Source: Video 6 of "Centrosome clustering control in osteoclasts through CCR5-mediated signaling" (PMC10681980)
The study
The authors compare osteoclasts, the multinucleated cells that resorb bone, grown from bone marrow of wild-type and Ccr5-deficient mice, and examine their internal organisation and vesicle traffic. Some Ccr5-deficient cells are given constitutively active Rho or Rac (small GTPases) by adenovirus.

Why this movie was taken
It belongs to a set following lysosome-like vesicles near the nuclei under four conditions: wild type, Ccr5-deficient, Ccr5-deficient with active Rho, and Ccr5-deficient with active Rac. The file carries no condition label; from file order it is probably Ccr5-deficient with active Rac, but this is unsure. Single panel, live mature osteoclast, no stain, external phase contrast microscope, ×100 oil objective. Red dots are not fluorescence: they are software marks on tracked vesicles, detected as dark spots and defined by the authors as lysosome-like structures. Images were taken at 10 per second for 50 s (500 frames). No clock is printed. Scale bar 10 µm.

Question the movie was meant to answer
Do the marked vesicles move, and if so in what direction relative to the nuclei, how far and how fast?

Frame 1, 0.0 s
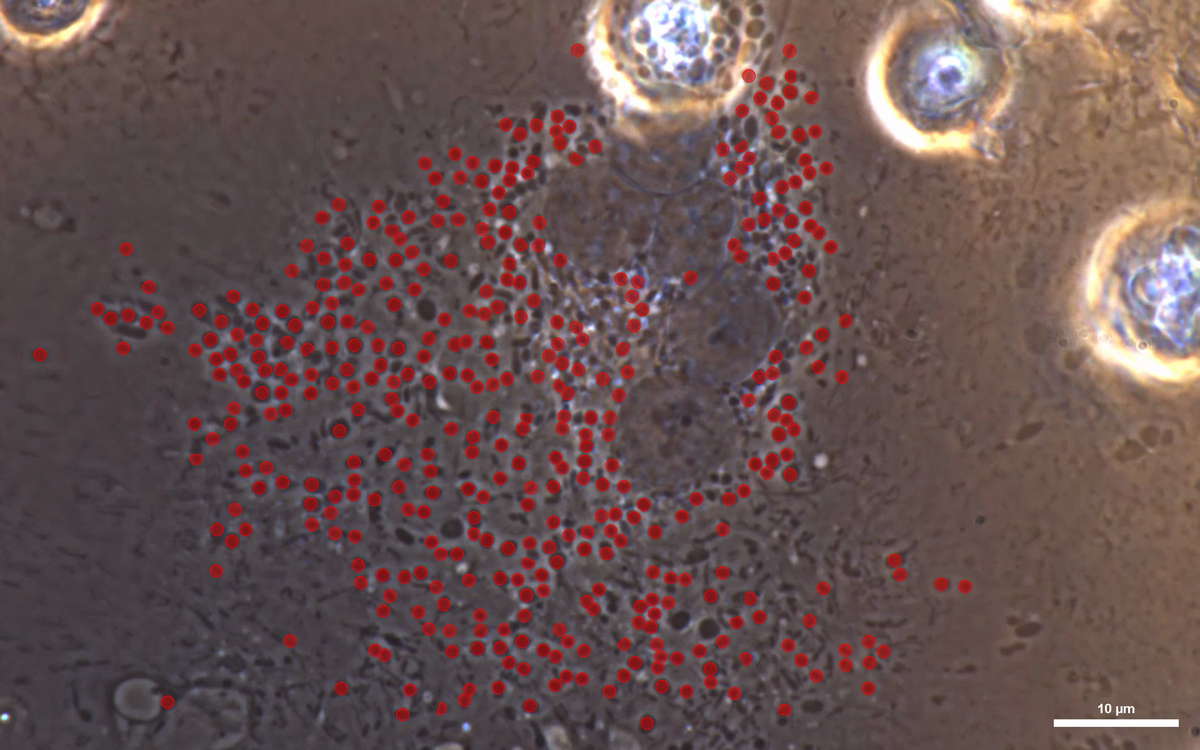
The system is one living osteoclast, a cell built by fusion of macrophage-lineage precursors. Four nuclei, each about 10 µm across, are clearly outlined in its thick centre, and a fifth probably lies partly under a rounded cell that overlaps one end of the cluster. The cytoplasm around them is packed with phase-dense organelles. The marked ones are lysosome-like by the authors' criterion of dark spots, so some could be endosomes or other dense granules. In resorbing osteoclasts, secretory lysosomes carry acid hydrolases such as cathepsin K along microtubules, with kinesins generally drawing them outward and dynein inward, and fuse with the ruffled border facing bone. Rho and Rac mainly organise actin, including the adhesion structures, and could change this traffic indirectly. The movie asks whether vesicles move, and which way, probably in a Ccr5-deficient cell given active Rac.

At the start, the vesicle population is strongly lopsided. It borders the nuclei but extends some 30 µm or more to one side, while only a narrow band lines the opposite side. Beyond that band, the thin, spread cytoplasm holds few marked vesicles and scattered slender rods, probably mitochondria. The nuclei exclude most vesicles. The rounded, phase-bright cells nearby are probably unfused precursors or loosely attached cells. One frame gives distribution only; direction and speed remain open.

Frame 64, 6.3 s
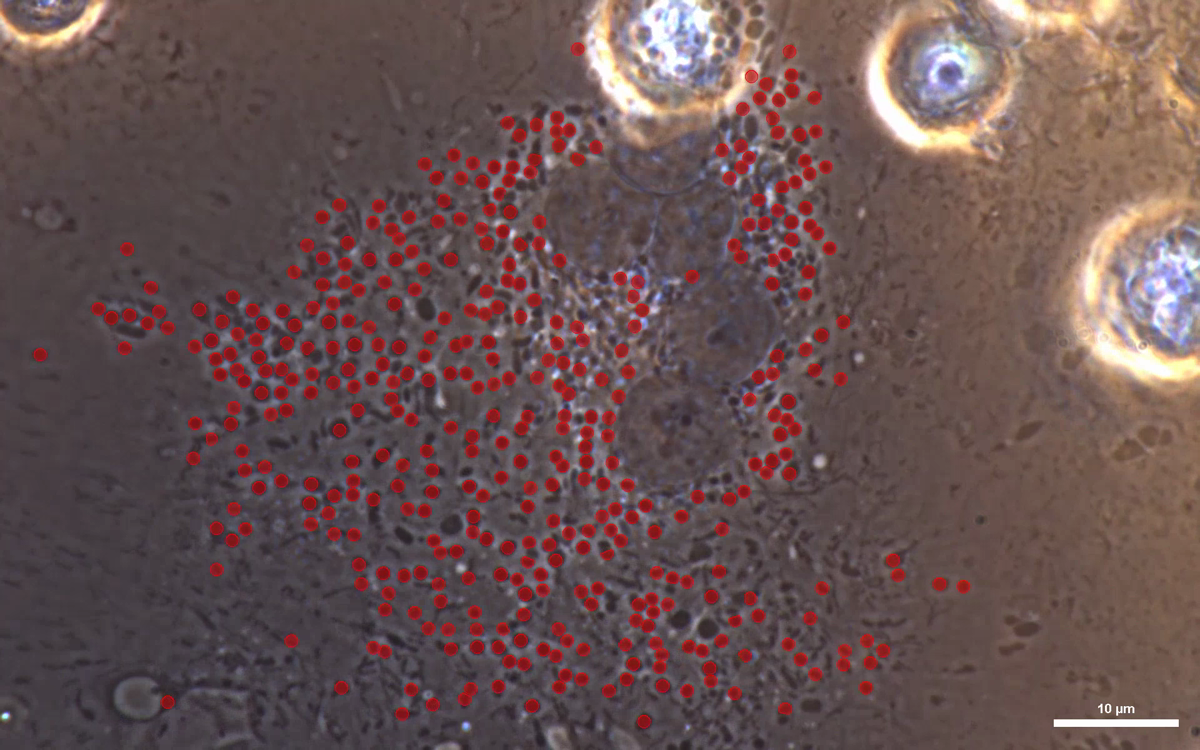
Most of the osteoclast's vesicles hold their place over these six seconds, but at least one is being transported. About 95% of marked vesicles shift by 0.3 µm or less, typically 0.1 µm, and keep the same neighbours, so the lopsided distribution is stable on this timescale. The clear exception starts about 12 µm outside the end nucleus, the one farthest from the overlapping rounded cell, beside two unusually large dark vesicles. It sets off within the first few seconds and moves about 1.3 µm toward the nuclei, at roughly 0.3 µm/s in its fastest stretch, while its neighbours stay still.

In other cells, kinesin and dynein carry lysosomes at roughly 0.5-1 µm/s, so this vesicle moves like slowed or hindered motor cargo, probably on dynein because it heads inward. The rest are probably paused through tethering to cytoskeleton or other organelles, crowding, or opposing motors that cancel out. Whether active Rac contributes cannot be judged from this cell alone.

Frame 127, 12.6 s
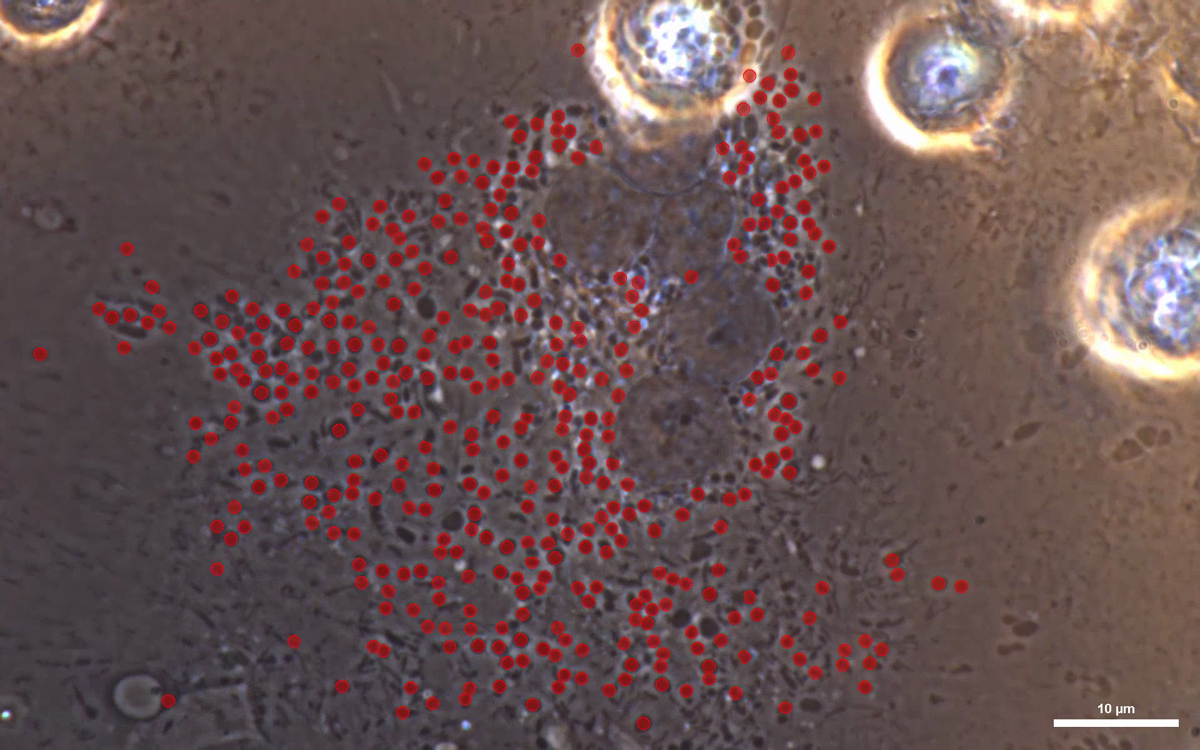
The moving vesicle continues its inward run while nearly all others stay held. It covers another 1.2 µm or so toward the end nucleus, near 0.2 µm/s, and now lies between the two large dark vesicles, which hardly move. Sustained progress past stationary neighbours points to its own motor and track rather than to flow of the surrounding cytoplasm. A second vesicle, in the broad field, moves about 0.8 µm inward. Otherwise about 87% shift by 0.2 µm or less. The dense field and the narrow band are equally quiet, so crowding alone is unlikely to restrain them; tethering or balanced motors would fit sparse areas too.

Outlying vesicles beyond the narrow band sit about 0.1-0.2 µm closer to the nuclei. Unmarked rods and particles in the thin cytoplasm there creep inward by about 0.1 µm too, so this is probably a slight contraction of the cytoplasm rather than vesicle transport. The nuclei hold position, giving no sign that the whole cell is migrating.

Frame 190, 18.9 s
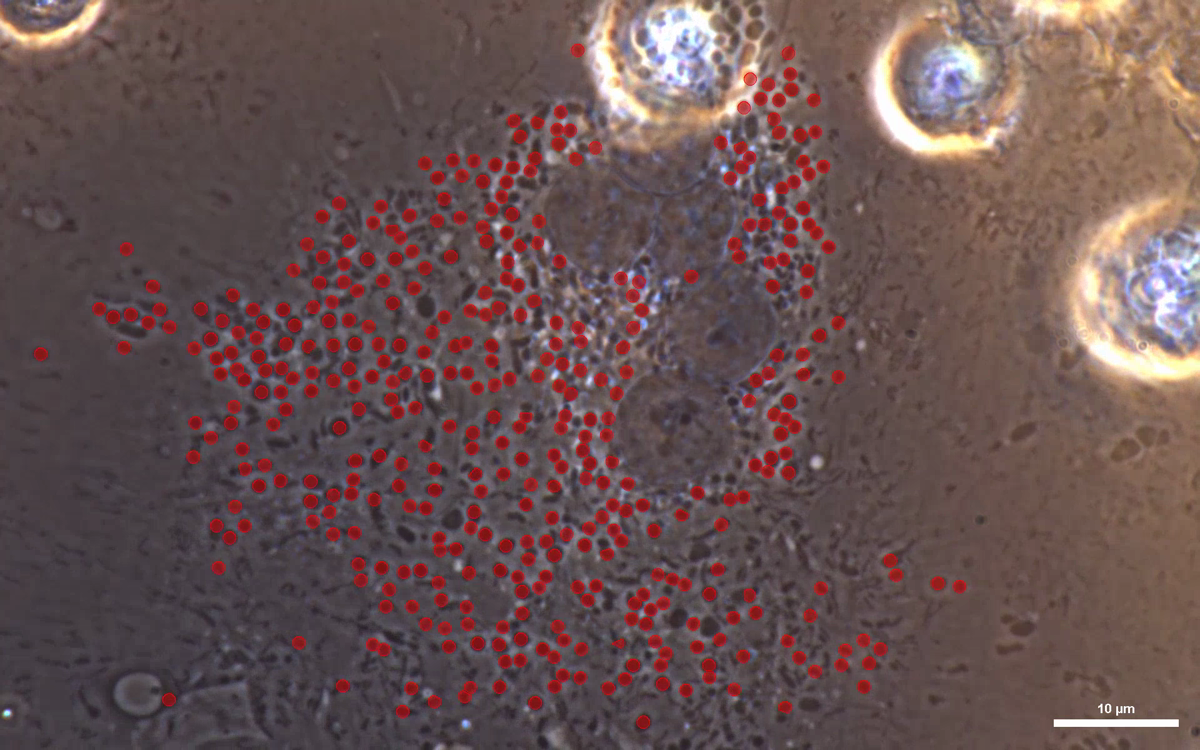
Inward transport of single vesicles goes on against a background that stays held. The vesicle passing between the two large ones slows but gains another 0.7 µm toward the end nucleus, so its run has now lasted most of 19 s. Two others also move clearly: one in the broad field shifts about 0.9 µm, and an outlier beyond the narrow band about 0.8 µm, both obliquely toward the nuclei and both in bursts of about 0.2 µm/s, with pauses before and after. Such stop-and-go steps fit intermittent motor pulling, probably by dynein working against a tether or crowding. An isolated vesicle at the sparse outer fringe of the broad side creeps only about 0.4 µm, which slow cytoplasmic movement could explain. Nearly 90% of vesicles shift by 0.2 µm or less.

The thin cytoplasm beyond the narrow band again creeps inward by about 0.1 µm, with its unmarked organelles. One of the rounded cells shifts or rocks by roughly half a micrometre while the osteoclast's nuclei hold still, which fits their being loosely attached.

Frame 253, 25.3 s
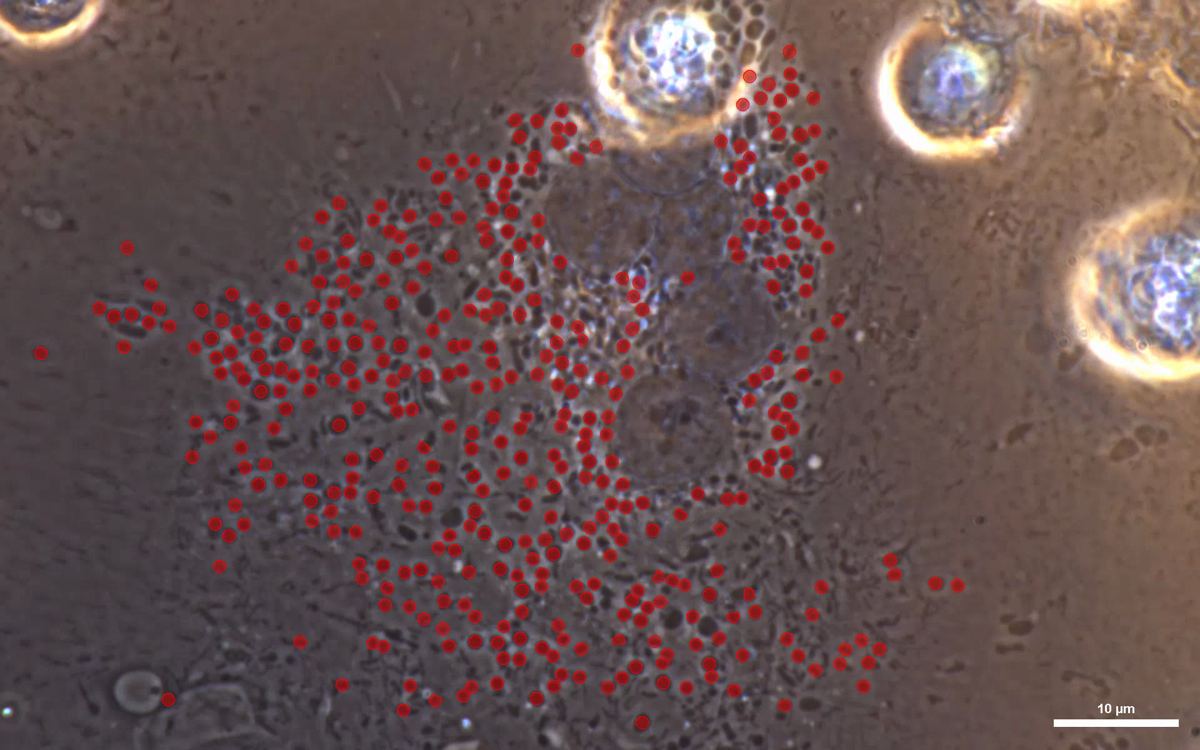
A few vesicles keep stepping inward while the population stays held. The vesicle that passed between the two large ones pauses for some seconds, then resumes, adding about 0.6 µm toward the end nucleus. Two vesicles in the broad field each move nearly 0.9 µm toward the nuclei, one reaching about 0.25 µm/s for two to three seconds. Pausing and restarting is what motor cargo does when its attachment is intermittent. About 85% of vesicles still shift by 0.2 µm or less. The lone vesicle in the crowded zone among the nuclei creeps by about 0.3 µm toward the central vesicle cluster, which slow cytoplasmic creep or a hindered motor could explain.

Two vesicles at the edge of the adjoining rounded cell move about 0.3 µm together. Their shared direction suggests passive carriage, perhaps by that cell, rather than separate motor steps.

The thin cytoplasm creeps about 0.1 µm inward on both the narrow-band side and the lower edge of the broad field, carrying its unmarked organelles along. One vesicle in the broad field moves about 0.4 µm outward, so vesicle movement is not all one way.

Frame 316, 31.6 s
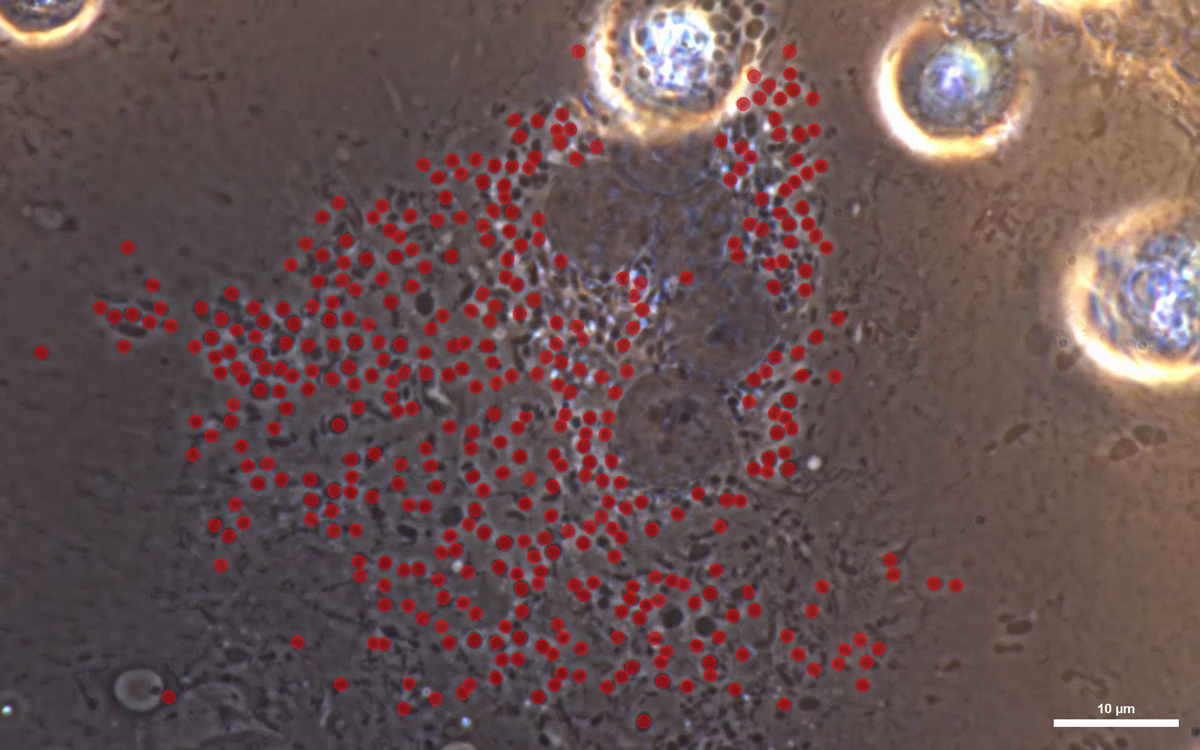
The osteoclast transports one vesicle steadily inward while keeping most in place. The same vesicle, now clear of the two large ones, moves a further 1.1 µm toward the end nucleus at about 0.2 µm/s. Over 32 s it has come more than 4 µm closer to that nucleus, so long-range transport does occur here, though slowly and in very few vesicles. Most others shift by 0.2 µm or less and keep their neighbours; a few move 0.4-0.6 µm in unrelated directions, as expected if they are tethered or confined and only jostle locally.

The vesicle lying among the nuclei now moves only about 0.1 µm, so its earlier creep has not become transport. Outliers beyond the narrow band sit about 0.1 µm closer to the nuclei, in step with the unmarked organelles around them, and the thin cytoplasm at the lower edge of the broad field creeps inward too. A slow shared contraction is therefore becoming the better explanation for these small shifts.

The rounded cells' edges shift by roughly half a micrometre while the nuclei hold still. This movement probably belongs to those loosely attached cells and says little about vesicle traffic in the osteoclast.

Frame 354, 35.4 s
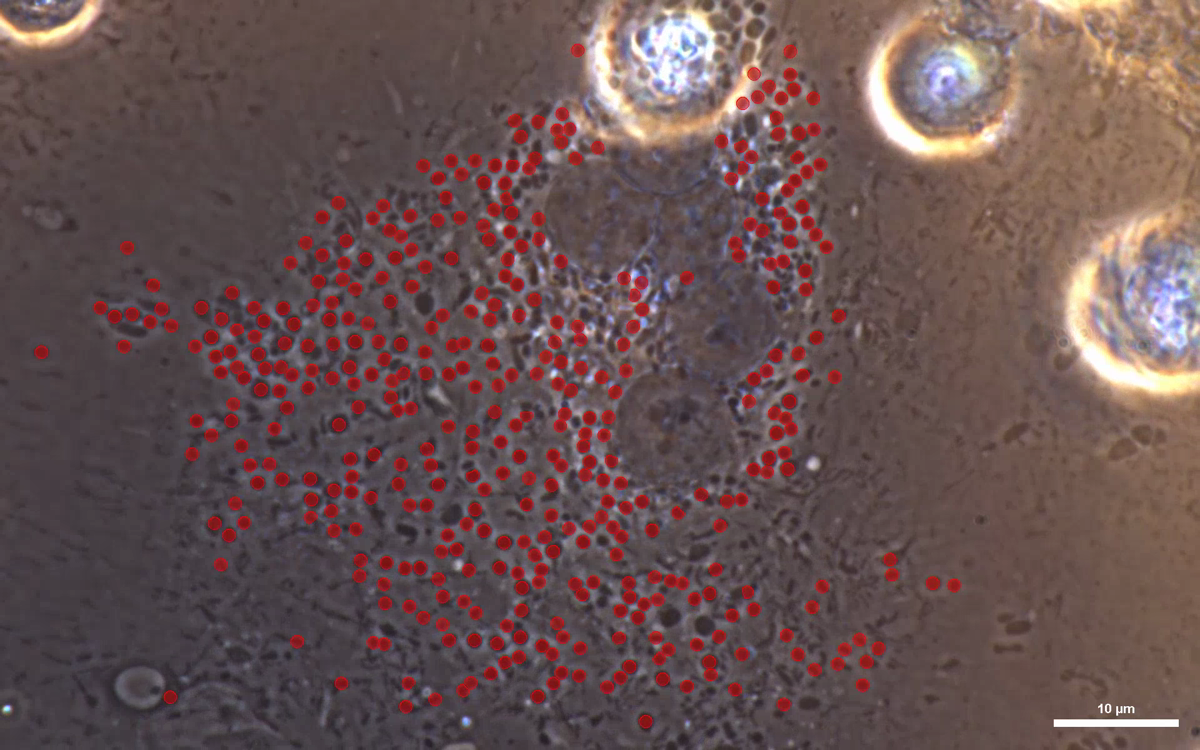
The inward-moving vesicle gains a last 0.3 µm and then settles about 7 µm from the end nucleus, ending a run that brought it nearly 5 µm closer to that nucleus. Losing its motor attachment or being captured by a tether could each stop it; the movie does not show which. All other vesicles stay held: about 96% shift by 0.2 µm or less, and the largest move, about 0.5 µm, runs sideways to the nuclei. The vesicle lying among the nuclei is again nearly still.

The two outermost vesicles beyond the narrow-band side sit just over 0.1 µm nearer the nuclei, moving together and with the unmarked organelles of that thin cytoplasm. The thin cytoplasm bordering the lower part of the broad field creeps inward at a similar or slightly lower rate, while the upper side of the broad field hardly moves. The pull is therefore not limited to one flank, but neither is it even around the cell.

Two neighbouring rounded cells each shift by about half a micrometre or slightly more, in different directions, while the osteoclast's nuclei hold still. This supports independent rocking of loosely attached cells over drift of the whole field.

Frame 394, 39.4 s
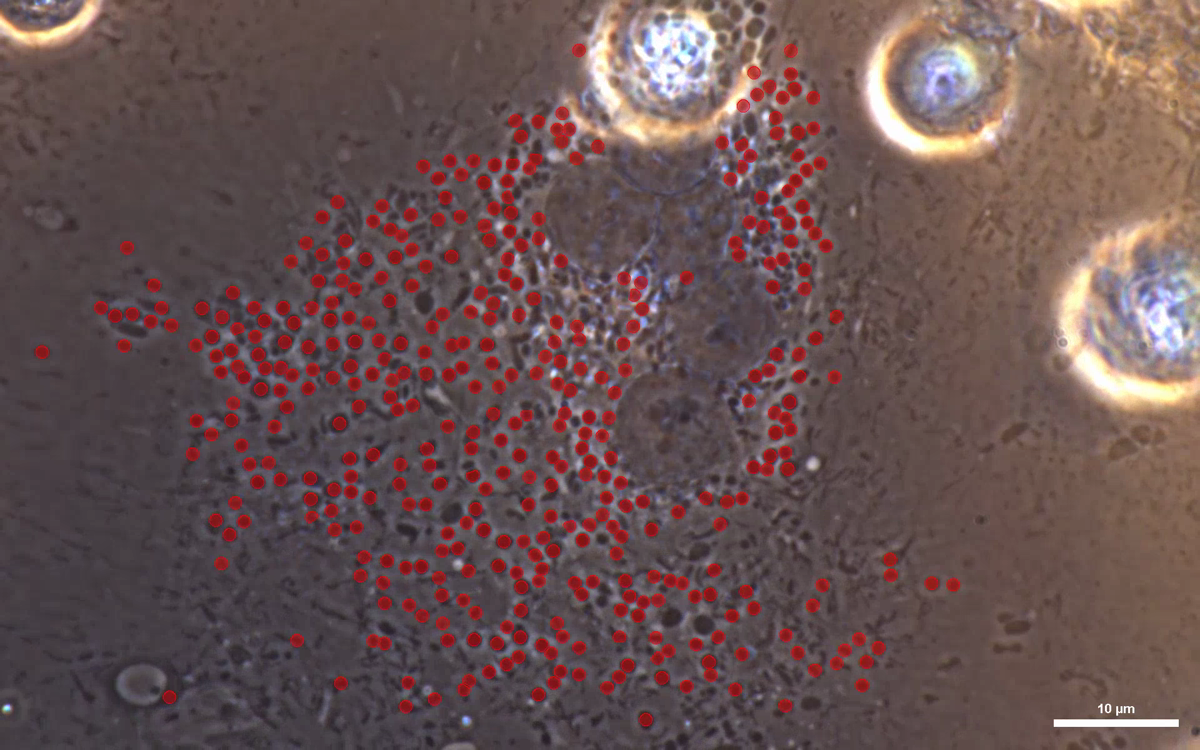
The osteoclast has no vesicle in transit in this interval. The one that ran inward stays where it stopped, and about 95% of vesicles shift by 0.2 µm or less. The largest moves are about 0.4 µm. One is in a vesicle at the edge of the broad field, obliquely toward the nuclear side; the other is in a vesicle at the margin of the end nucleus, slightly away from it. At about 0.1 µm/s on average and in opposed directions, they fit local jostling or brief hindered motor steps better than travel.

The cytoplasm beyond the narrow band and below the broad field creeps inward by less than 0.1 µm, with unmarked organelles moving alongside the marked vesicles, while the nuclei stay put.

The large rounded cell beyond the narrow-band side moves steadily by nearly 1 µm, partly toward the osteoclast. This is about ten times the inward creep of the cytoplasm beside it, so the cell is not simply carried along. That fits rolling or slow displacement of a loosely attached cell; one interval cannot show directed approach.

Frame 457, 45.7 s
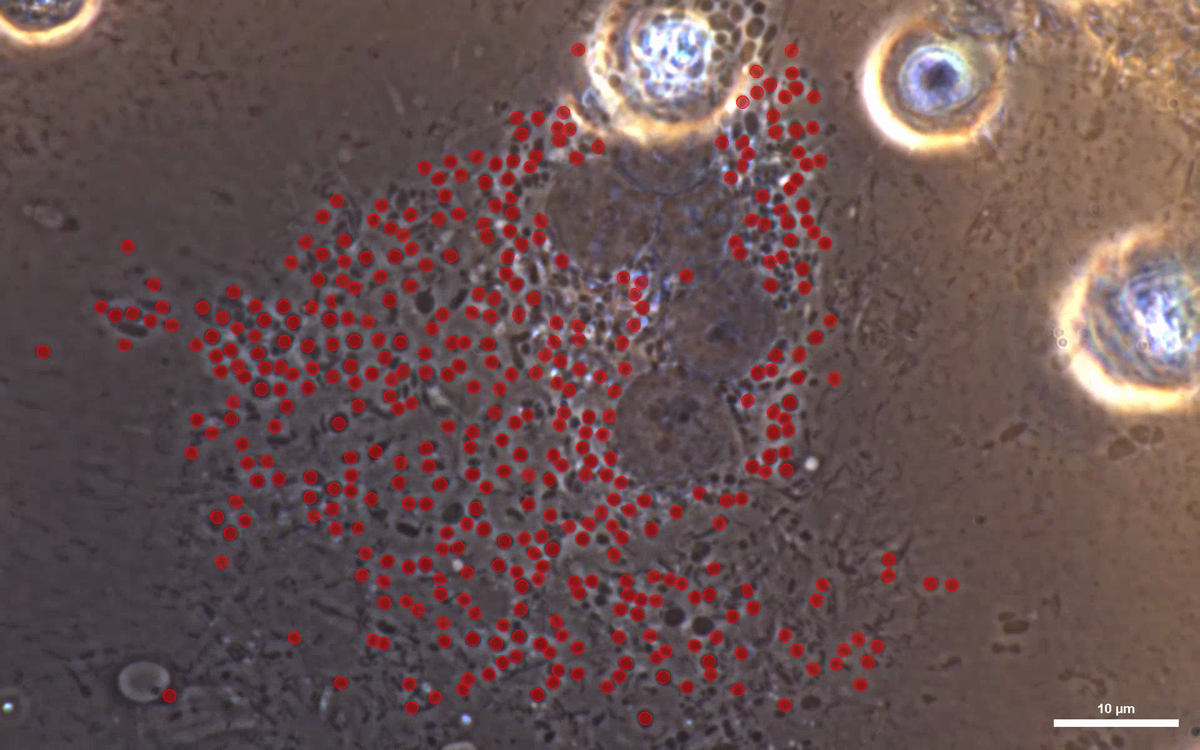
The osteoclast keeps most vesicles in place, about 86% shifting by 0.2 µm or less, but several make short individual moves. One in the broad field beside the end nucleus is almost still until about 42 s, then advances some 0.65 µm obliquely toward that nucleus at about 0.25 µm/s. One at the margin of the same nucleus moves about 0.7 µm back against it, largely in a burst of about 0.4 µm/s lasting a second. Abrupt starts and reversal suggest motors pulling intermittently on confined cargo. An outlier beyond the narrow band, beside the middle nucleus, creeps more evenly, about 0.6 µm inward at roughly 0.1 µm/s. Its nearest neighbours barely move, so it too is probably pulled individually.

Underneath these moves, the thin cytoplasm beyond the narrow band and below the broad field creeps inward by about 0.1 µm, unmarked organelles included. Single pulled vesicles and a slow shared contraction can therefore coexist.

The large rounded cell again moves about 0.5 µm partly toward the osteoclast, and another rounded cell shifts similarly while the nuclei hold still. Passive rolling of loosely attached cells remains likelier than demonstrated directed approach.

